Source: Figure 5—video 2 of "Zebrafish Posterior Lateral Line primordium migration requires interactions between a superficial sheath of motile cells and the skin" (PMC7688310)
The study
The authors image the posterior lateral line primordium, a group of 100-150 cells that migrates along the zebrafish embryo between the somites and the overlying skin. They look at flat superficial primordium cells lying just under the skin, and test the role of the skin by removing it over the primordium with a tungsten needle.

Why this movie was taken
It follows the superficial cells of a living, anaesthetised embryo after the skin was removed and while it heals. Single grey panel: LifeAct-Citrine (TgBAC(cxcr4b:lifeact-citrine)), which labels F-actin in the primordium. The caption says the embryos also carry Tg(krt4:dsred), a skin marker not displayed (the main text names a membrane marker, cldnb:lyn-mscarlet, instead). The red line is the edge of the healing skin, drawn from the DsRed signal; which side is covered is not labelled. Z-projection of processed Airyscan confocal images. Printed clock 0 to 8425 s; scale bar 10 µm.

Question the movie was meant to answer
How do the shape, surface and F-actin of superficial primordium cells relate to whether skin lies over them?

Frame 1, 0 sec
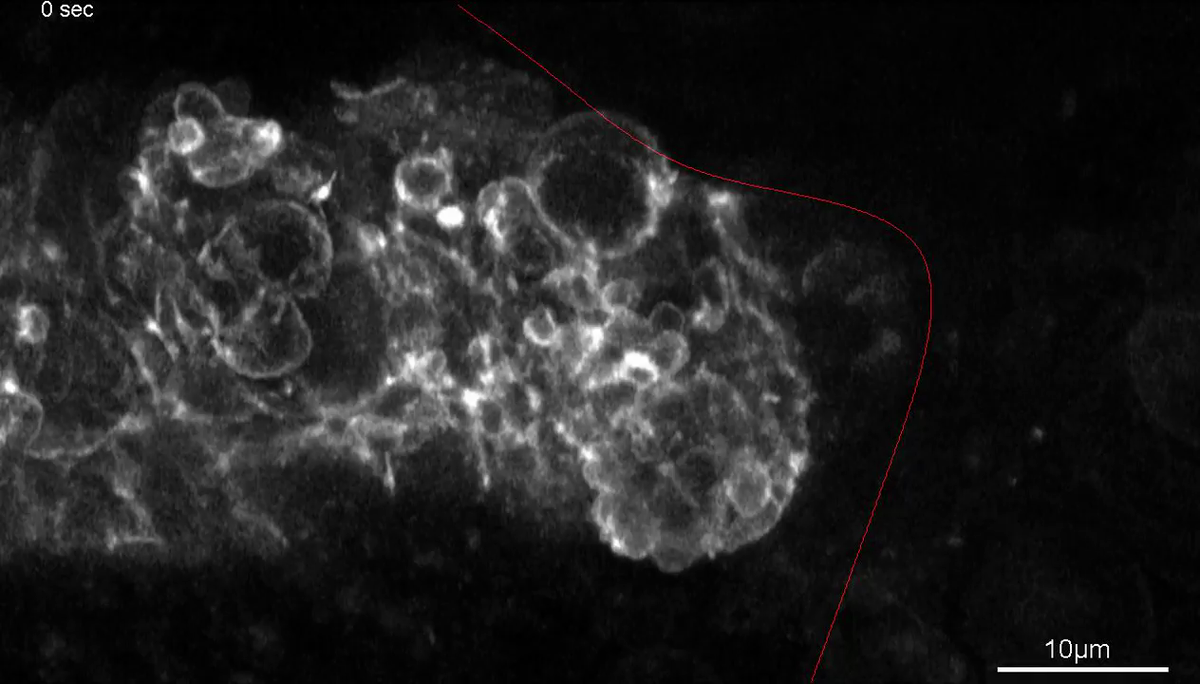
The posterior lateral line primordium is a cohesive group of cells that crawls between the somites and the skin, so its superficial cells normally have a solid surface on both sides. In migrating cells generally, Arp2/3-driven actin assembly spreads flat lamellipodia where membrane grips a substrate, whereas a cell with poor adhesion and a contractile actomyosin cortex tends to bleb: pressure pushes membrane off the cortex, and a new actin cortex then forms beneath the bulge. Removing the skin takes away the upper surface, and healing should return it, so the same cells can be compared in both conditions.

At the start most superficial cells are rounded and blistered rather than flat. LifeAct outlines many spherical bulges, from about a micrometre to roughly 8 µm across, and the rounded end of the group is studded with them. Their F-actin rims suggest many already carry a cortex, though one frame cannot show whether they are growing or retracting. Protrusion has not been lost entirely: thin, actin-rich spikes project from one flank, and a dim, flat sheet about 12 µm long lies along the other, close to the skin edge. Almost all of the labelled tissue lies on one side of that edge, which curves around its rounded end; the blistering suggests this is the bare side, with skin probably advancing from beyond the tip. Needle damage could also contribute to the blebbing.

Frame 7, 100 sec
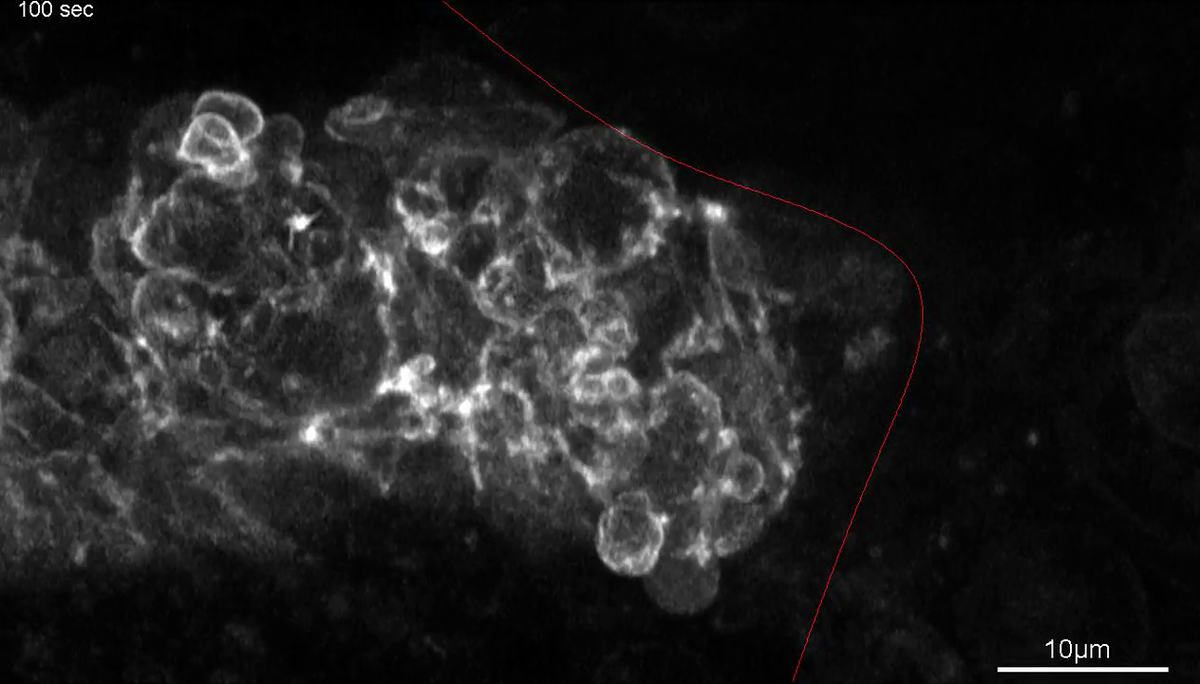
The superficial cells are blebbing actively: bulges grow and round up within about 25 to 50 seconds, so the blistering is ongoing and not just residue of needle damage, though injury could still have helped start it. At the rounded end, a bleb about 4 µm wide appears with a faint LifeAct rim, which brightens over the next 50 seconds as the bleb shrinks slightly. Beside it, a newer bleb swells with dim, diffuse LifeAct and almost no rim. Together they fit the known order: membrane detaches, cytoplasm flows in, then F-actin assembles beneath it. Myosin, not labelled here, probably drives the retraction that follows. A bleb mid-group, already rimmed, shrinks and crumples, as expected of a contracting cortex.

The largest sphere, about 8 µm, persists and may be a rounded cell body. The skin edge has shifted only about 1 µm toward the group, consistent with skin advancing from beyond the tip.

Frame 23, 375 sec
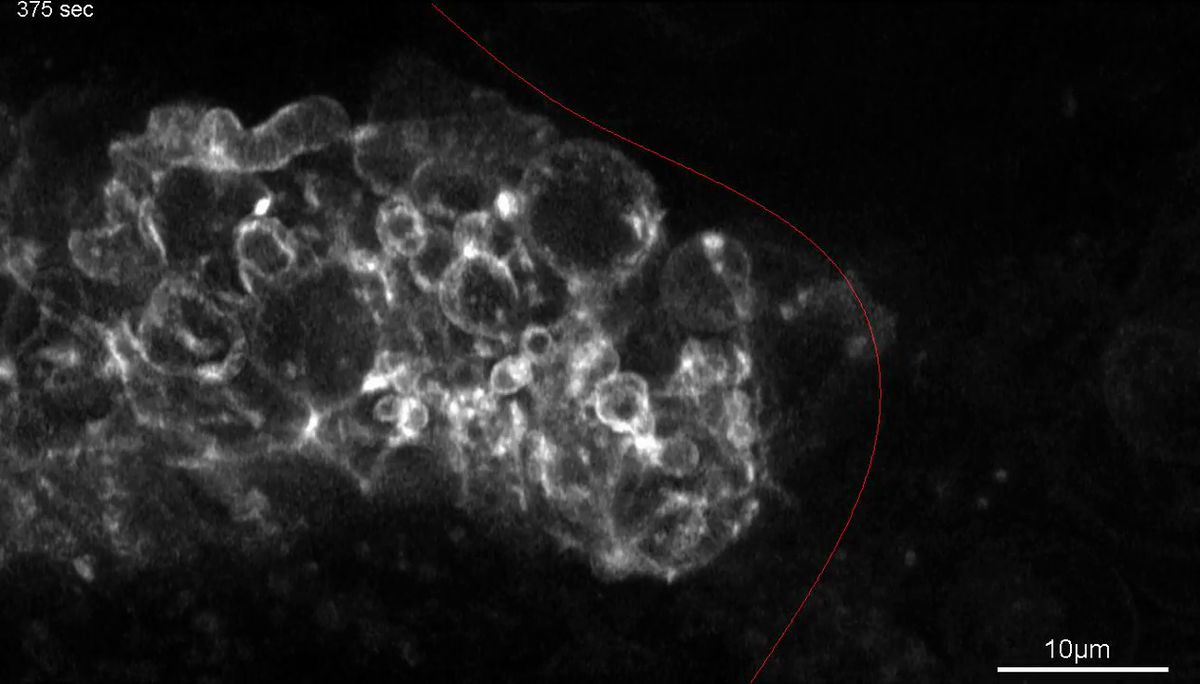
The exposed superficial cells keep blebbing, and several blebs now go through the whole cycle. At the rounded end, the bleb that was dim and almost rimless gains a bright F-actin rim within 50 seconds and shrinks over the next 25. Its older neighbour collapses into a dense actin knot, as expected when a contracting cortex pulls the membrane in. Another bleb forms nearby by 225 sec and is gone by 325 sec, so this membrane probably detaches repeatedly.

Not every bulge follows that rhythm. A dim one near the tip enlarges to about 5 µm and persists for 150 seconds without a strong rim. The 8 µm sphere remains, supporting a rounded cell body.

The skin edge closes in by about 2.5 µm, but roughly 1 µm of this is shared: the 8 µm sphere and faint landmarks beneath the skin slip back together, while debris behind the group does not. Relative to the cells, cover gains only about 0.3 µm/min, and the shared slip argues against the advancing edge simply pushing the group's end. With the edge only just crossing a faint LifeAct patch beyond the tip, the blebbing cells remain uncovered.

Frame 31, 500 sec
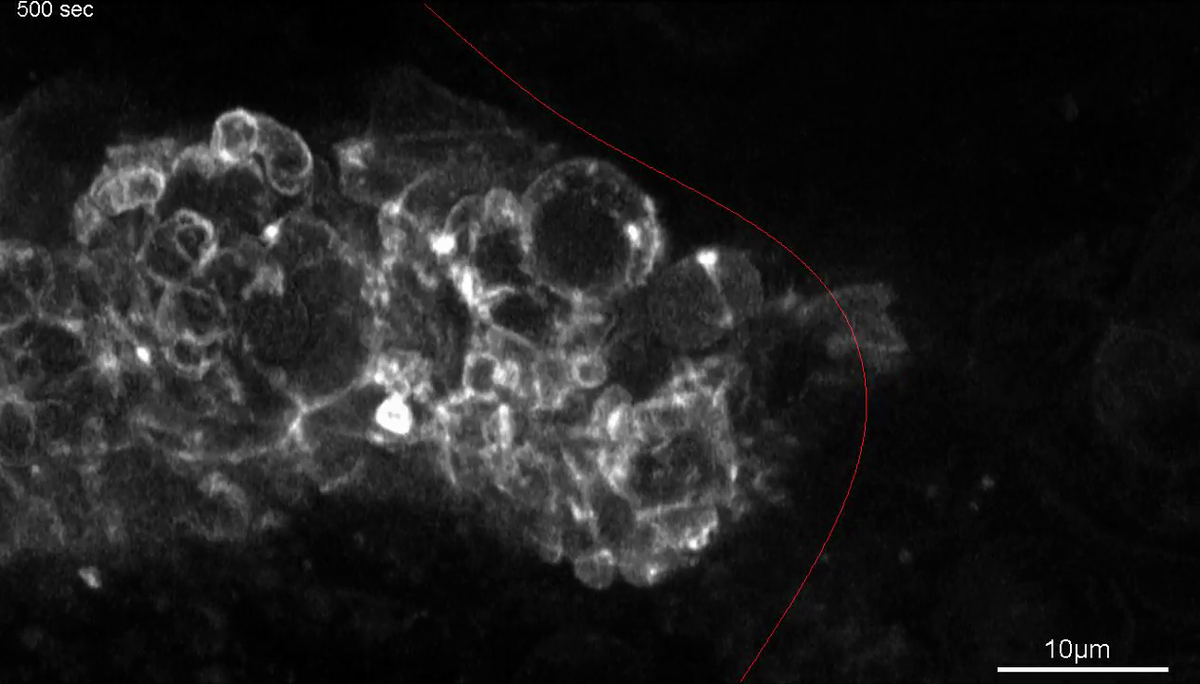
The bare superficial cells keep blebbing, while an actin-rich protrusion spreads flat where it passes under the skin. At the rounded end, a dim, nearly rimless bulge at 425 sec has an F-actin rim by 450 sec, at about 4 µm across, and is crumpled and bright by 500 sec. This is a full expansion, cortex assembly and retraction in roughly 75 seconds. The older rimmed bleb nearby collapses to a knot within 50 seconds, and a mid-group bulge folds into angular actin.

Beyond the tip, the faint LifeAct patch sharpens into a straight-edged, ribbed sheet reaching about 2 µm past the skin edge. Its front advances slightly while the edge closes in by about 1 µm. The sheet resembles a lamellipodium, as expected if skin supplies adhesion, but it existed before, so cause is unproven.

The 8 µm sphere and the dim bulge near the tip still persist; one small, intensely bright body mid-group does not resolve, and may be a contracted bleb or a damaged fragment.

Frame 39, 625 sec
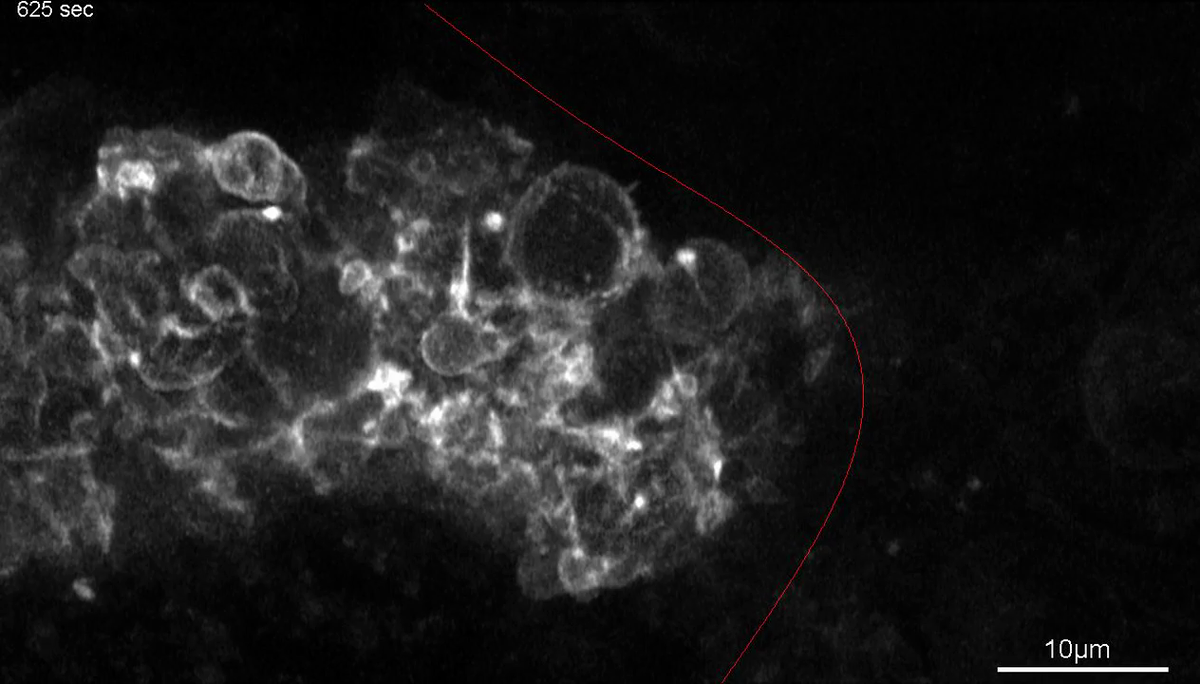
The covered protrusion does not hold. From 550 sec, the flat F-actin sheet that reached under the skin pulls back, and by 625 sec its ragged remnant lies inside the skin edge. The edge barely moves at the tip and gains about 1 µm along one flank, so the loss of overlap comes from the protrusion retracting. Brief or partial cover was therefore not enough to stabilise it, perhaps because adhesion was weak, which tempers the earlier idea that skin supplies grip.

The bare cells keep blebbing. A mid-group bleb, about 6 µm across with a clear rim at 525 sec, shrinks and folds into angular actin by 575 sec, and a large one at the rounded end crumples too. A new rimmed bleb of about 4 µm appears between 575 and 625 sec, beside a lengthening actin spike that could be a filopodium or a retraction fibre.

The 8 µm sphere persists. The intensely bright body shrinks and is no longer distinct by 625 sec, favouring a contracted bleb over debris.

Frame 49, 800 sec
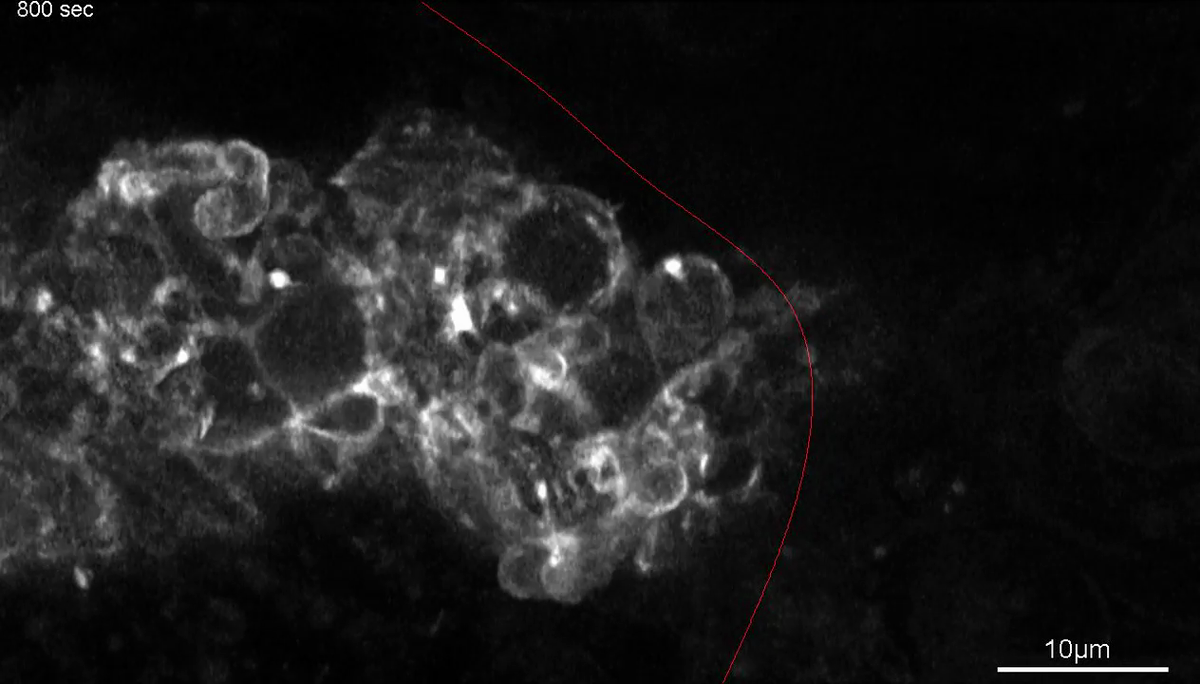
The bare superficial cells go on blebbing, and one bleb shows how the intensely bright bodies arise. The 4 µm rimmed bleb beside the actin spike shrinks by 675 sec to a pair of small, sharply rimmed lobes, and by 725 sec to a dense F-actin knot about 2 µm across. This supports the contracted-bleb reading: the cortex probably compacts faster than its actin disassembles, since the knot lasts to 800 sec. The spike stays joined to it until 775 sec and is mostly gone by 800, which fits a retraction fibre under tension, though a filopodium remains possible. At the rounded end, rimmed blebs of 3 to 5 µm replace those that collapsed.

The skin edge closes in by about 3 µm at the tip, of which nearly 1 µm is backward slip shared by the group and by landmarks under the skin; relative to the cells it gains about 0.7 µm/min, still faster than before. A faint LifeAct sheet again reaches about 2 µm past it, so covered protrusion resumes. However, the flat sheet present on the bare flank from the start persists as an angular, better-rimmed patch although the edge is now farther from it, so flatness is not exclusive to cover. The 8 µm sphere and dim bulge persist.

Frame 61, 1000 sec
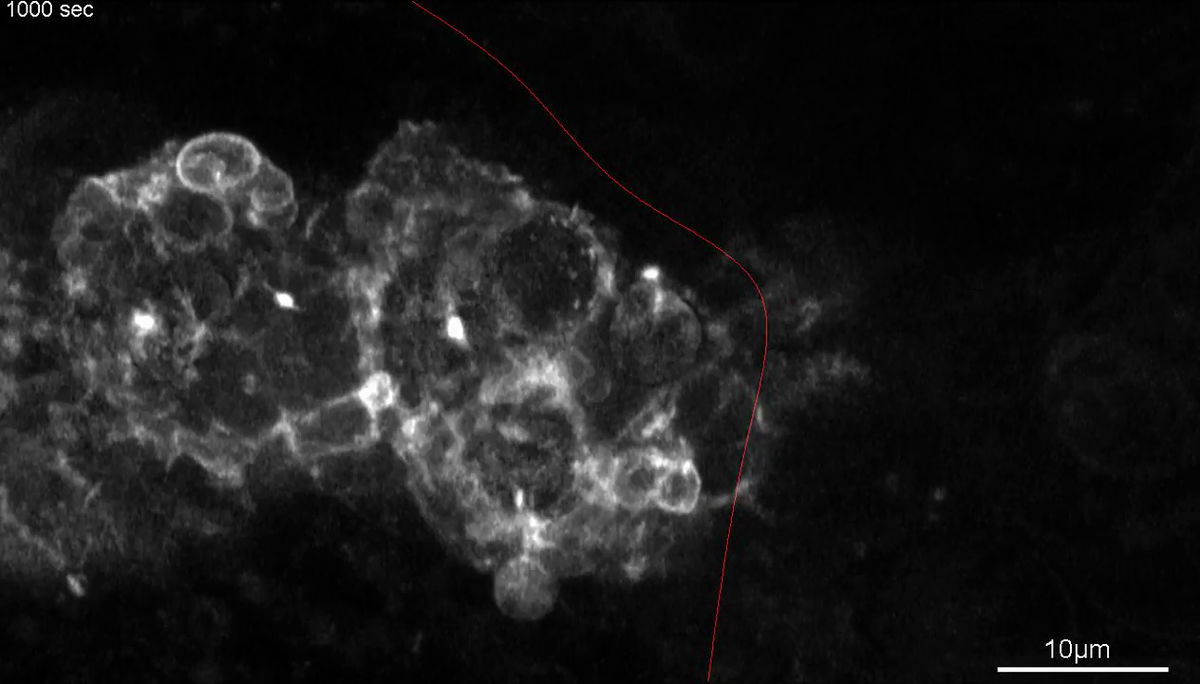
The skin now covers more of the flat F-actin protrusions ahead of the group, and this time they last. Faint, ribbed fans, visible past the skin edge by 875 sec, still reach about 6 µm under it at 1000 sec, whereas the earlier sheet pulled back. The edge closes in about 2.7 µm while the fans' front advances 1 to 1.5 µm, but the bare cells and landmarks under the skin slip back nearly 1 µm together. Relative to the cells, skin and protrusion therefore contribute about equally to the new overlap. Longer contact may let adhesion hold the fans, but the cause is still untested. The bare flattened patch loses its pointed corner, where a rounded bulge now sits.

The cell bodies remain bare and blebbing. Mid-group, rimmed blebs collapse into a dense actin patch by 900 sec, which spreads and dims by 1000, as expected if cortex disassembles after contraction. Elsewhere a rimmed bleb of about 5 µm on the rear flank persists for roughly 100 seconds, so retraction is not always prompt.

Two very bright bodies last the whole interval, so the contracted-bleb explanation probably does not cover them all; fragments remain possible.

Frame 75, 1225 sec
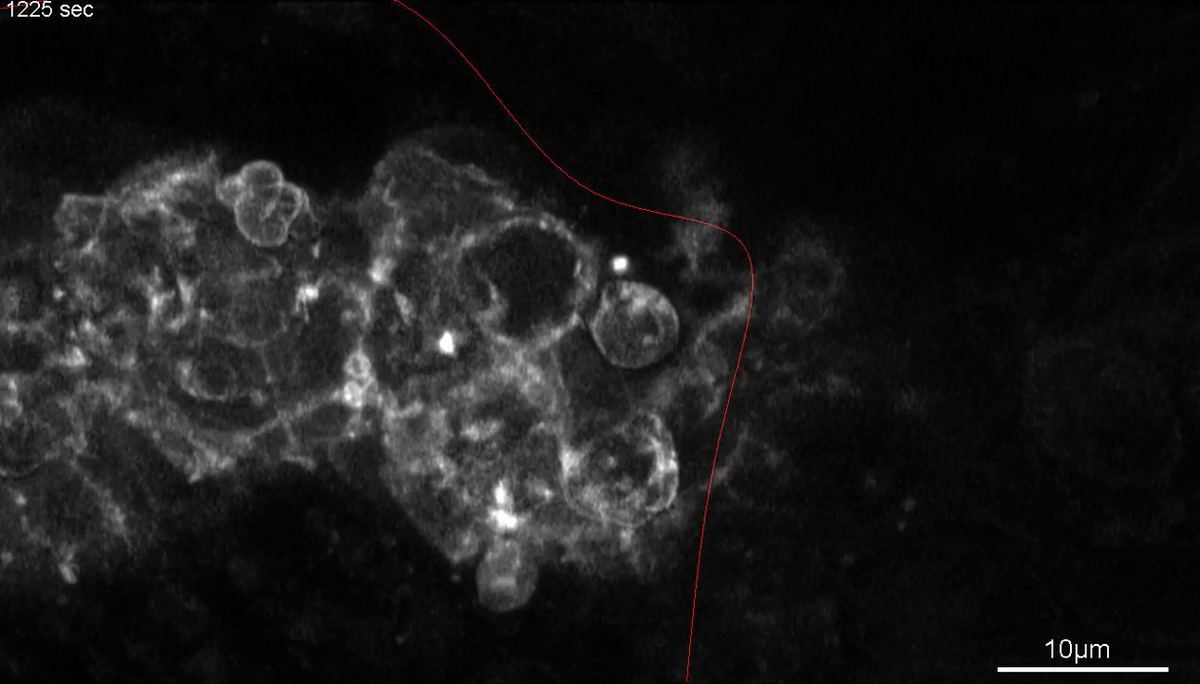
The bare superficial cells keep blebbing, and the rounded end shows repeated membrane detachment at one site. Two rimmed blebs of 2 to 3 µm give way by 1125 sec to a bulge about 6.5 µm wide, with brighter F-actin remnants inside its thin rim. The membrane has probably peeled away again, leaving older cortex inside. The rim thickens in places by 1225 sec, but the bleb has not collapsed. On the rear flank, the long-lived bleb shrinks by 1125 sec, then a lobed cluster swells beside it.

The persistent dim bulge finally gains a clear F-actin rim by 1200 sec while barely shrinking, so cortex assembly there can lag expansion by many minutes. The bright body touching it now stands apart, favouring a fragment.

Healing slows: the edge moves about 1 µm, as do the cells, so coverage barely improves. Protrusions persist under the skin but are less sharply ribbed, and one faint outline looks rounded, so cover has not yet ensured stable flattening.

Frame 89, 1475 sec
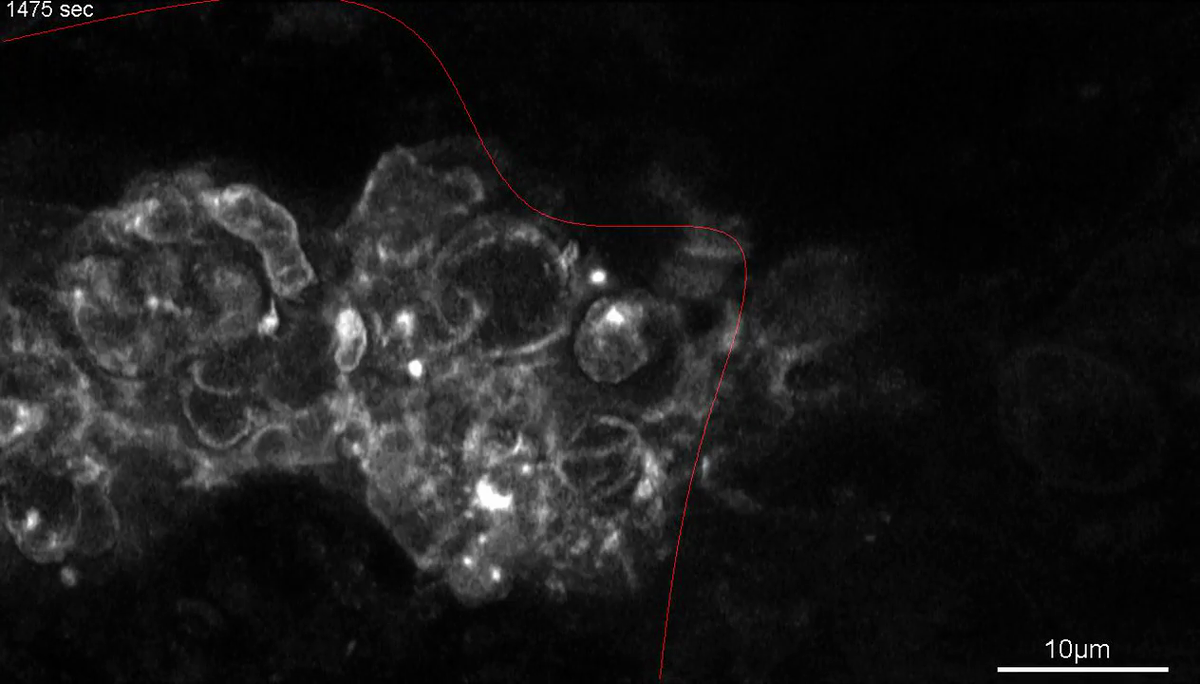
The bare superficial cells still bleb, while the covered protrusions stay flat. The large bleb at the rounded end thickens its F-actin rim until 1325 sec, then swells to roughly 8 µm with a fresh thin rim by 1375. By 1475 it has shrunk and folded into actin arcs, so the membrane probably peeled off once more before the new cortex contracted. On the rear flank, the lobed cluster flattens, then becomes a scalloped tube about 7 µm long. Its lobes probably merged, or each bleb started at the margin of the last. The long-lived dim bulge shrinks slightly as its F-actin gathers into a bright cap, fitting slow contraction.

Under the skin, the rounded outline was transient: feathery, ribbed fans reach about 8 µm past the edge by 1275 sec, and fainter sheets remain at 1475. The skin gains about 2 µm along the flank, just meeting the bare flattened patch. At the tip, edge and cells shift together, leaving the blebbing bodies uncovered.

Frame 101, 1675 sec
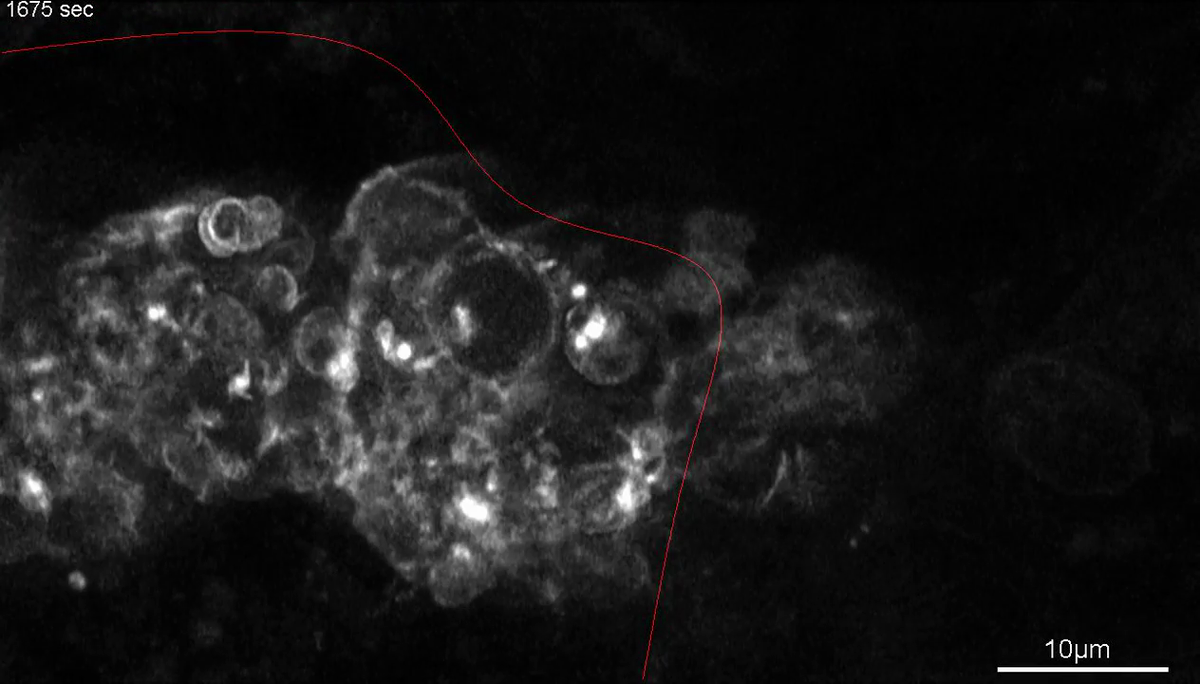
The protrusions beneath the skin now build a broader, more actin-rich sheet while the bare cells continue to bleb. Ribbed F-actin spreads within the covered fan from 1500 sec, and by 1675 sec it reaches about 11 µm past the skin edge. Its front advances about 2 µm as the skin gains about 1.5 µm, so protrusion itself contributes to the overlap. A spiky second protrusion appears nearby by 1600 sec. This strengthens the link between cover and flat protrusion, without separating adhesion from confinement.

In the open, the rear-flank tube resolves into rimmed spheres of 2 to 3 µm by 1575 sec. Mid-group, a bright body gives way to a chain of two rimmed blebs by 1625 sec, then to one with dense actin at its base. The folded tip bleb contracts into bright knots. The flattened flank patch, barely meeting the skin edge, becomes rounded, so its flatness was not stable. The persistent dim bulge gains actin clumps without shrinking, which weakens my slow-contraction reading.

